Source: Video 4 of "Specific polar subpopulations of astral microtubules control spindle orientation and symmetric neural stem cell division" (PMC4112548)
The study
The authors image dividing progenitors in the developing mouse neocortex, live and in fixed tissue, and use very low doses of microtubule drugs and changes in LGN, a spindle-to-cortex linker, to ask what controls spindle orientation.

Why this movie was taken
It is the solvent-only (DMSO) control for tests of 25 pM taxol, a microtubule stabiliser. It follows an apical progenitor, classed as proliferating because it lacks Tis21::GFP, in an organotypic coronal slice of E14.5 Tis21::GFP mouse dorsolateral telencephalon. The frames are greyscale and appear to show only DNA (vital dye Hoechst 33342); the chromosome plate reports spindle orientation. Neighbouring nuclei are also stained. The caption gives 1.5 min per frame and 15 min in total, but this file has 8 frames, fewer than that implies, so the timing, and possibly the match of file to caption, is unsure. No clock or scale bar is visible in the frames seen.

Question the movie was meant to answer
How does the orientation of the chromosome plate behave over time before and into anaphase in a control cell?

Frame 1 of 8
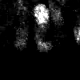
Apical progenitors are the epithelial stem cells of the developing neocortex. Each spans the wall from the ventricle to the basal lamina, moves its nucleus to the ventricular surface for mitosis, and rounds up there. In these cells, astral microtubules reach from the spindle poles to the cortex, where LGN, bound to NuMA and dynein, helps pull on them. A spindle lying parallel to the ventricle holds its chromosome plate perpendicular to it, so both daughters can inherit apical membrane, as proliferative divisions generally require. The study asks which astral microtubules keep this alignment. This solvent-only cell should show how much a plate normally rocks before anaphase, the baseline for 25 pM taxol.

Hoechst reports only DNA here, so spindle, cortex and LGN must be inferred. The likeliest dividing progenitor is the cell whose dim, irregular chromatin borders the DNA-free zone, presumably the ventricle, because apical mitoses sit there. Its chromosomes form a hook: a faint limb along the apicobasal axis and a denser foot bent sideways at the ventricular end. That fits chromosomes still congressing to the spindle equator, or a plate lying obliquely to the optical section. The much brighter smooth oval just basal to it, partly saturated, looks like a strongly stained neighbouring nucleus and touches the hook's basal end. The bend allows no reliable plate angle, and no sister sets have separated.

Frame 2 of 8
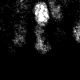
The progenitor is drawing its chromosomes towards a single plate. The sideways foot of chromatin at the ventricular end is shorter and less sharply bent, while the limb running basally has become denser and more continuous. Late congression would do this: kinetochore microtubules and chromokinesins bring outlying chromosomes to the spindle equator. A tilted plate turning edge-on, or moving into the optical section, would also do it, and the rise in DNA signal in the basal limb favours some contribution from these. The array is still bent, leaning roughly 15 degrees from the presumed apicobasal axis, and the remaining foot accounts for part of that lean, so it is not yet a measure of spindle orientation.

There is no anaphase separation. Two interphase nuclei flanking the mitotic cell shift basally, while its chromatin stays beside the ventricle. The neighbours therefore move relative to the mitotic cell, although Hoechst alone cannot separate nuclear migration from tissue deformation.

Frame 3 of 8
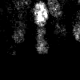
The progenitor's chromosomes now lie in a nearly straight column along the apicobasal axis, so the plate is close to edge-on and roughly perpendicular to the presumed ventricle. The foot at the ventricular end has shrunk to a small flare, and the array's lean falls from about 15 to about 4 degrees. Most of this change comes from the side chromatin joining or overlapping the main column, so it is better read as plate formation, or as an oblique plate turning into view, than as a whole spindle rotating in the plane of the image.

The spindle itself is unseen, but a plate in this position implies poles on the lateral sides of the cell. In other epithelia, LGN, NuMA and dynein at the lateral cortex pull on astral microtubules to hold such a planar spindle. Sister chromatids have not separated. The neighbouring nuclei continue to drift basally by different amounts, while the ventricular end of the plate hardly moves.

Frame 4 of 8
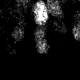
The progenitor remains before anaphase, with its chromosomes held in one column near-perpendicular to the presumed ventricle. The column leans about 8–10 degrees, some 5 degrees more than before. A spindle rocking under unequal astral pulls would look like this, but the plate is still ragged, with a small flare of chromatin at its ventricular end and a broader basal part. These uneven ends can shift the fitted axis by a similar amount, so slight rocking is possible rather than shown.

The plate keeps its breadth and contains no continuous gap that would mark parting sister chromatids. Its basal end still touches or overlaps the bright neighbouring nucleus, so its full length cannot be measured. The plate's ventricular end stays in place while a flanking interphase nucleus moves a little further basally. The system has changed little in this interval, as expected while the spindle checkpoint holds the cell before anaphase, although Hoechst does not report the checkpoint.

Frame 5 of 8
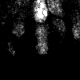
The progenitor has gathered its chromosomes into a compact, nearly straight metaphase-like plate. The ventricular flare has been absorbed, the width is almost even from end to end, and the DNA is densest along the midline. The plate now leans about 5 degrees, a return of roughly 5 degrees from the last frame. This could be a small rocking of the spindle as opposing astral pulls vary, but the loss of ragged ends could produce much of the change.

The basal end of the plate begins to clear the bright neighbouring nucleus, which has receded basally by about a tenth of the plate's length. The plate does not move with it: its ventricular end stays where it was. A flanking nucleus also withdraws further. Interphase nuclei are therefore moving past an apically held mitotic cell, probably by interkinetic migration or local tissue deformation. No sister chromatid separation is visible.

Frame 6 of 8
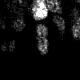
The progenitor holds a compact, straight chromosome plate, now fully separated from the bright neighbouring nucleus by a DNA-free gap. Its lean of about 5 degrees from the presumed apicobasal axis is unchanged from the last frame, as are its length and width. The spindle therefore holds a steady orientation in this plane over the interval, with its inferred axis close to parallel to the ventricle. Balanced astral pulling would do this, but a plate angle cannot show which forces are acting.

The densest chromatin has shifted from one central band to two faint parallel strands, with a shallow dip between them that is clearest halfway along the plate. This could be sister chromatids just beginning to part, or the two faces of a slightly turned plate. The plate has not widened and the strands remain joined, so anaphase is not established.

The gap opens because the neighbour's near end moves away basally; the plate does not shift towards the ventricle to make it.

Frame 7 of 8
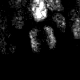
The dividing progenitor has entered anaphase. Its single chromosome plate has become two matched, roughly parallel chromatin sets beside the presumed ventricle, with clear DNA-free space between them. The bright nucleus just basal to them stays whole, as a non-dividing neighbour would.

The separation fits within one frame interval and already reaches about 0.6 of the former plate length. Known anaphase mechanisms explain it: separase cleaves cohesin, kinetochore microtubules shorten and the spindle elongates. Each set is about a quarter shorter than the plate was, as chromatids gather towards the poles or the sets tilt slightly out of the plane. Chromatin wisps facing the gap may be trailing chromosome arms.

The sister sets lean about 7 and 15 degrees from the presumed apicobasal axis, compared with about 5 for the plate, and they move apart along a line about 13 degrees from the presumed ventricle. The spindle therefore kept its near-planar orientation into anaphase, with at most a turn of several degrees. Balanced astral pulling would predict this, but Hoechst cannot show the forces or how apical membrane is shared.

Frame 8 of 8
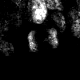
The progenitor is moving further through anaphase: its two sister chromatid sets lie about a quarter farther apart than before, a smaller gain than in the previous interval. Early separation is typically fast because kinetochore microtubules shorten while the spindle elongates; the slower advance here probably reflects chromatids nearing the poles. Each set is also about a tenth shorter. Chromosome arms are reported to shorten along their length in late anaphase (PMC11346515), and clustering at the poles would add to this, though a focus change could contribute. A faint wisp beside one set may be a trailing chromosome arm.

The separation axis stays within a few degrees of its previous direction, about 10 degrees from the presumed ventricle, and both sets now lean by about 8–10 degrees, so they are more nearly parallel. There is no clear spindle rotation during anaphase. That fits steady astral anchoring and places the future daughters side by side along the ventricle, as expected for a proliferative division. Orientation alone does not settle fate, however, because proliferative and neurogenic divisions can differ without a change in spindle orientation (PMC5110243). Neither cleavage nor daughter fate is visible.

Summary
An apical progenitor gathers its chromosomes at the spindle equator, holds them there and then separates them, while astral microtubules are thought to connect the poles to cortical pulling machinery. A spindle parallel to the ventricle makes a plate roughly perpendicular to it. Only DNA is seen here, so spindle and cortex are inferred.

At 1.5 min per frame, the movie spans about 10.5 min. The caption's 15 min does not fit 8 frames, but the sister sets separate at a pace similar to the companion taxol movie (Video 5) at its stated 1.5 min. The dividing chromatin lies between a brighter non-dividing nucleus and the presumed ventricle. It is bent at its ventricular end in frame 1 (0 min), straighter by frame 3 (3 min), and forms a compact, nearly upright bar in frames 5 and 6 (6–7.5 min). This could be late congression, or an oblique plate turning edge-on. Clear anaphase separation appears between frames 6 and 7 (7.5–9 min). By frame 8 (10.5 min) the sister sets are about a quarter farther apart, side by side along the presumed ventricle. Cytokinesis is not seen.

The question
The movie answers partly. Once straight, the plate leans about 4, 8–10, 5 and 5 degrees from the presumed apicobasal axis in frames 3 to 6, always in the same direction. Any in-plane rocking is therefore about 5 degrees, and ragged plate ends in frame 4 could account for it. The bent chromatin in frames 1 and 2 allows no reliable spindle angle. The sister sets lean 7 and 15 degrees in frame 7 and 8–10 degrees in frame 8, separating along a line 10–13 degrees from the presumed ventricle. The near-planar metaphase orientation thus carries into anaphase with at most a turn of several degrees.

This steadiness is not universal among controls: in a solvent-only neurogenic cell (Video 6) the plate axis ranges over about 19 degrees in the first four frames, then its chromatin appears as a ring seen face-on. Rotation out of the plane is hard to measure here. One control cell cannot define normal variability, establish the taxol effect, or show that astral pulling caused the steadiness.

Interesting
1. Interphase neighbours shift away from the presumed ventricle while the plate's ventricular end barely moves. One flanking nucleus recedes by about 0.6 of the plate length in frames 1–6 and is nearly lost by frame 8; others move less. The unequal shifts argue against simple drift and fit basalward interkinetic migration beside an anchored mitotic cell. Moderate confidence; focus change, frame alignment or tissue deformation could contribute. Test with 3D imaging, membrane label and a cell-cycle reporter.

2. A dark gap opens between the plate and the bright neighbour by frames 5 and 6, because the neighbour recedes basally. By frame 8 the neighbour's near end has moved partly back toward the ventricle, as the sister sets shorten and separate. The mitotic cell's changing shape may displace packed nuclei, or the neighbour may move independently. Low confidence; test with membrane imaging and mild actomyosin inhibition.

3. Each sister set is already about a quarter shorter than the plate in frame 7, and about 30% shorter by frame 8. Most of the change therefore accompanies anaphase onset, favouring gathering toward the poles, with later shortening of chromosome arms possibly adding to it. Tighter packing need not follow: electron microscopy of human cells found chromosome volume rising in late anaphase (PMC11346515). Moderate confidence, since tilt or focus could shorten the sets. Test with histone and centrosome markers in 3D, measuring set length and volume.

